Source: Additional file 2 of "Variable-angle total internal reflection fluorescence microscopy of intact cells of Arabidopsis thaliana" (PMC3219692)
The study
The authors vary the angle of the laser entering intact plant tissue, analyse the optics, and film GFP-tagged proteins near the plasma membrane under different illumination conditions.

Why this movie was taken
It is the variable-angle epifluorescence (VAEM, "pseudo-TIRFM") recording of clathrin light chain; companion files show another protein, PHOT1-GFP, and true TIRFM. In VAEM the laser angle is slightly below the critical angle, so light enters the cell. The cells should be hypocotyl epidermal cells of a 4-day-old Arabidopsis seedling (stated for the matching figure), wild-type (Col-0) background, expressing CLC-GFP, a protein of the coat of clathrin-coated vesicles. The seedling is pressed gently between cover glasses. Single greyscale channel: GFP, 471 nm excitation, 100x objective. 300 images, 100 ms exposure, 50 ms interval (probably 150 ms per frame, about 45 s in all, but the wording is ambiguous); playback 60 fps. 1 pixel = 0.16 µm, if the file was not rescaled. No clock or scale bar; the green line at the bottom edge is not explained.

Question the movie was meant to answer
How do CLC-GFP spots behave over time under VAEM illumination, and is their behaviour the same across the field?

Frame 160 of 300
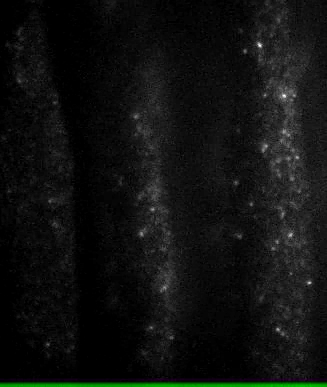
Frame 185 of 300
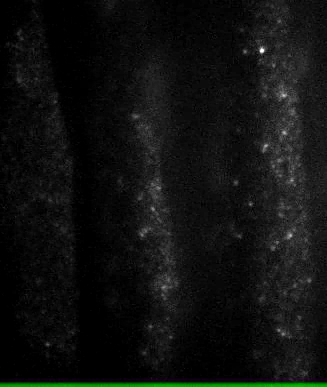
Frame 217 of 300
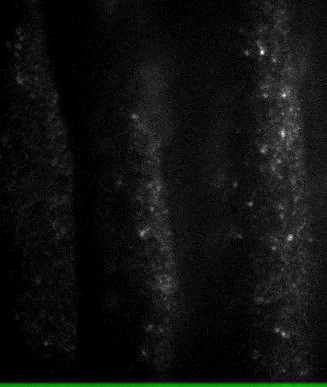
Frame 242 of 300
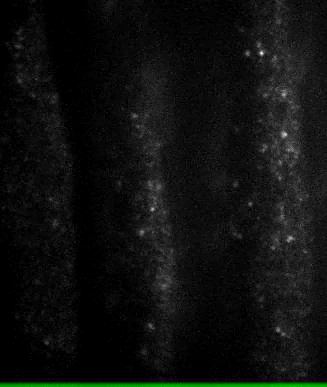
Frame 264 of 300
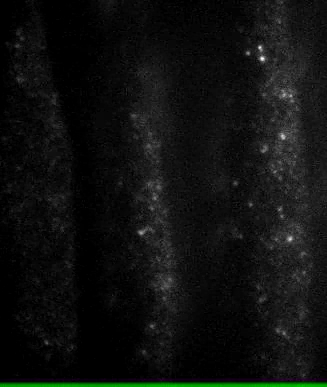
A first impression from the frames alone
Bodies described as arrested or fixed keep creeping the same way, more than ten times slower than the runs. The notes say the file leader ran, halted and stayed, and they call the lower bright body fixed. Across the sheets neither stays put. From frame 137 to 300 the halted leader shifts by roughly a micrometre toward the lower end of the strip. The lower bright body shifts about as far the same way between about frames 120 and 288. The lowest bright member of the crowded group does likewise between about frames 120 and 206. These are my by-eye estimates. The brightest spot of the upper cluster and the middle isolated spot hardly move, so whole-tissue drift is a poor explanation. Inference: arrest may not be a rigid tether. Bodies may be held in a slowly moving cortical layer (ER or actin mesh), or slip on their anchors, giving a second, slow transport mode beneath the fast runs. Local shear of the pressed cell is the main alternative.

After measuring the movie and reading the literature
Some clathrin bodies creep while neighbours stay put
In one movie of a pressed plant seedling, all three bright clathrin-labelled bodies that a first reader picked out crept about a micrometre the same way along the cell while nearby bodies shifted much less, which is most simply an uneven, slow form of the stop-and-go movement already known for plant organelles; its cause was not tested.

Limits first. This is one movie with one label. What the creeping bodies are, and what holds or pulls them, cannot be tested here; no companion movie is a fair control, and whether there are one or two speed classes is not decided.

Plant endomembrane bodies run along actin and then stop. The question was whether bright CLC-GFP bodies described as halted or fixed really stay put. All three named bodies move. The leader runs ~18 px in frames 96-132 (~0.5-0.6 px/frame), settles above the crowded group, then advances another 7.5 px by frame 300 at 0.051 px/frame. The lower body advances 5.4 px at 0.040 px/frame from frame 144, and the crowd member 6.1 px at 0.069 px/frame in frames 119-206. At 150 ms per frame these are 43-74 nm/s. Six comparison bodies move at 0.001-0.018 px/frame; some of them still wander 1-2.4 px. Rigid drift is about 0.2 px. Spots injected into the real frames read near zero when static and 8.0-8.5 px when moved at 0.05 px/frame. Clean segments have no step above 0.6 px, so swaps do not explain them.

Several results qualify this. The lower body's by-eye shift includes a doublet rejoining. It and the crowd member had little trend before frame ~105, so only one body shows run followed by creep. The creep is uneven. The tenfold ratio holds for the leader and lower body but not the crowd member. Direction is shared only locally: 10 of 16 large net shifts go down and 6 up, nearly all along the cell. Directional persistence is nominal in 8 of 17 chosen tracks, but only 3 pass a Bonferroni level with short blocks, 1 with long blocks and none with both.

Simple shear fits poorly, since moving and still bodies interleave. A single moving strand is harder to exclude: the right-strip creepers lie at x 278-291, and two slower bodies there also shift slightly down. The simplest inference is loose attachment to a cortical support pulled now and then, a variant of stop-and-go.

The paper names 'lateral-movement' and 'blinking' modes and marks moving spots in Fig. 3B without speeds. The nearest paper opened, PMC3402901, reviews stop-and-go motion and slow microtubule-linked movement; PMC13680970 leaves an 'intermediate' class unanalysed. What is left as new is small: directed slow shifts of three clathrin bodies in intact hypocotyl epidermis.

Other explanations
1. Several bodies carried by one slowly flowing strand or ER sheet, 22%. For: downward creepers share x 278-291. Against: (281,215) and (282,206) in the same band show no significant drift (p 0.68, 0.36), though both shift 1.6-2.8 px down, which is in its favour; velocity correlations are of mixed sign (leader/crowd member -0.74, lower/(282,206) +0.67), but rest on 20 smoothed points.
2. Local shear or relaxation of the pressed cell, 7%. For: seedling pressed between cover glasses. Against: moving and still bodies interleave, both directions occur, onset is mid-movie, rigid drift ~0. A local shear confined to one band is not excluded.
3. Chance wander chosen by eye, 8%. For: post hoc choice, few bodies survive Bonferroni, no body in both block sizes; controls wander too. Against: 15-frame steps go down in 8/10, 9/10 and 5/5.
4. Swap, focus or tracking artefact, 3%. For: the lower body is a doublet at frames ~120-140; the crowd track is lost or swapped after ~frame 235; (279,173) has an ambiguous jump near frame 150 and is not counted as a clean creeper. Against: clean segments have steps <=0.6 px; injected spots are recovered; no duplicate frames.

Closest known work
NEAREST: PMC3402901 (opened; review): same - stop-and-go plant Golgi, microtubules in the stop phase, pollen-tube mitochondria 0.17 um/s on microtubules versus 1.73 um/s on actin, very slow vesicles on microtubules. Differs - other organelles, assayed outside the intact cell. Left as new: slow directed shift of 3 CLC-GFP bodies in intact hypocotyl epidermis, 1 of them straight after a run.
PMC13680970 (opened): plant organelle steps sorted into linear, wiggling and an unanalysed 'intermediate' class; hitchhiking and flow models. Differs - N. benthamiana leaf; pauses assumed to be random.
PMC6294250 (opened): slow-mobility TGN subset in Arabidopsis, more frequent in a microtubule-linked mutant; no creep speed in the passages read.
PMC5853478 (opened): Golgi tethered to ER, moving together under optical tweezers; not spontaneous creep.
PMC7322076 (opened): VAEM of Arabidopsis Golgi, directional plus Brownian-like movement.
PMC10656550 (opened): Golgi-derived compartments attached to microtubules, different cargo.
PMC13012880, PMC8514473 (opened): organelle speeds ~0.1 to several um/s, above this creep.

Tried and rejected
Gaussian-fit tracking returned no output; local-maximum tracking replaced it. I first took the bright top body (259,42) for the leader; kymographs and sheet positions corrected this. That top body creeps 0.035 px/frame in frames 101-170, then advances in two bursts, but its creep does not pass the random-sign test (p 0.12). Whole-field drift and a single constant creep speed were rejected. Whole-movie mover counts in files 1, 3 and 4 were not used as repeats or as absence. The speed histogram cannot test for two modes. Searches did not return the Akkerman Golgi-cortex or Hamada pausing papers; these are unread leads from memory, so novelty against them is unknown.

